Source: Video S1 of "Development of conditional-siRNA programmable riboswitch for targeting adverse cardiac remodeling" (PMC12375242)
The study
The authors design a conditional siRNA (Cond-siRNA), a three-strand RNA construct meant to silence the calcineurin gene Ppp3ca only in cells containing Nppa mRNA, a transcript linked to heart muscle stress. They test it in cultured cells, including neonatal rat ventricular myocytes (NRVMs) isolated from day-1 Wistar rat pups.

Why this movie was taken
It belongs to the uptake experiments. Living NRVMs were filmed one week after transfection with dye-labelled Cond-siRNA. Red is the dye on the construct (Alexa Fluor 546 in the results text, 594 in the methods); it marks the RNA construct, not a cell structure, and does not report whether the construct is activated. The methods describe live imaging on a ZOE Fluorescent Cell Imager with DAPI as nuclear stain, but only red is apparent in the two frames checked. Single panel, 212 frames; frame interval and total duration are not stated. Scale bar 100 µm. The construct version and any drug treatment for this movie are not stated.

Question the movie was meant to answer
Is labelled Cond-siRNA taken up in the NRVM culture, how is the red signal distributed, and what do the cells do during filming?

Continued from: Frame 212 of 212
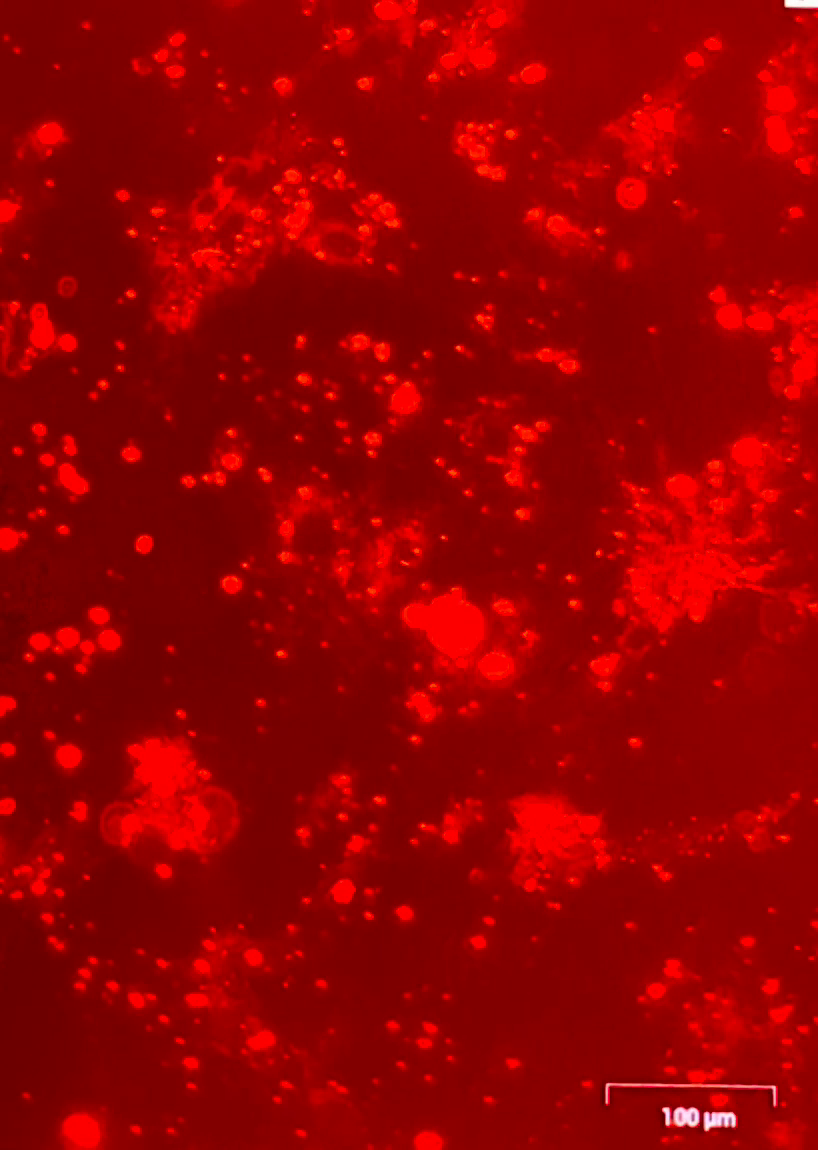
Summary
Cond-siRNA should release its Ppp3ca-silencing strand only after meeting Nppa mRNA in the cytosol. Carrier-delivered RNA usually enters cells by endocytosis and mostly stays in vesicles (PMC12217163), and the dye reports location only. The frame interval is unknown, so times are given as frames; the picture is renewed only about every 11 frames, giving about 20 distinct moments.

From frame 1 the culture held abundant label as puncta, label-ringed dark ovals (the smaller ones probably nuclei) and ragged clumps. This pool kept its arrangement through frame 212, its puncta staying within a few tenths of a micrometre, with no resolvable contraction or vesicle transport.

A second pool moved from the first renewal (frame 5) onward. Relative to anchored puncta, the large sphere travelled about 45 µm, the ring-shaped body beside the spiky clump about 44 µm, the upper round body about 35 µm and the isolated body left of the sphere about 32 µm, without recoil. A pale shell passed across the lower-left clump and emerged beyond it (about frames 104-212) without dragging it. The sphere covered its small neighbour by about frames 66-85 and had mostly uncovered it by frames 196-212. The neighbour reappeared in its original place among the anchored label, so the sphere almost certainly passed over it. Slow flow of medium carrying loosely held cells, aggregates or droplets is the likeliest cause.

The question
The movie answers partly. Label clearly persists in the culture after a week (every frame), mostly as puncta. The arrangement around dark ovals in the upper left, stable from frame 1 to 212, fits endosomal or lysosomal retention in attached cells. Uptake is therefore plausible, but without a membrane, nuclear or myocyte marker, neither internalisation nor cell type is proven.

The attached cells do nothing resolvable. No puncta pull together and recoil, and a local shortening of about 2% should have been visible. Weaker beats could be missed, and so could slow ones if the movie is only seconds long: one such culture beat about once every 4 s (PMC1950081). The conspicuous movement (frames 1, 66, 151, 212) is passage of rounded bodies, not beating. Silencing and construct activation cannot be judged.

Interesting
1. Mobile and anchored bodies coexist, and the mobile ones form an ordered pattern. Their paths converge: the upper body veers down by about 24°, the sphere up by about 10°, and bodies below it up by about 25-31°. Bigger bodies go farther: about 45 µm for the 34 µm sphere, 32 µm for a 12 µm body and 6-12 µm for specks of about 5 µm. Flow that speeds up with height above the dish would do both; tethering of dying cells could also slow some. At ordinary video rate (a guess) the sphere would move about 6 µm/s, far too fast for crawling. I am confident of the relative motion and fairly confident of flow. Test with inert beads, z-stacks, annexin V and a viability dye.

2. Several mobile bodies alternate between rimmed, mottled and nearly uniform, from early frames on (the ring-shaped body gains a sharp rim at about frame 98), while anchored label stays equally sharp. Tumbling or bobbing of shell-like bodies could do this: dead cells coated with complexes, labelled membranes or lipid droplets. Compression may contribute; confidence is low. Test with confocal sections, a membrane dye and a neutral-lipid dye.

3. Label-ringed ovals keep punctate signal a week after transfection. This could be a long-lived lysosomal depot or dye left from degraded RNA, which a single label cannot tell apart (PMC4482072). I am moderately confident of perinuclear placement around the smaller ovals, not of RNA integrity. Test with Hoechst, LAMP1, troponin T and galectin-8 (for endosomal damage), a surface-quenching wash, and gel analysis of recovered RNA.

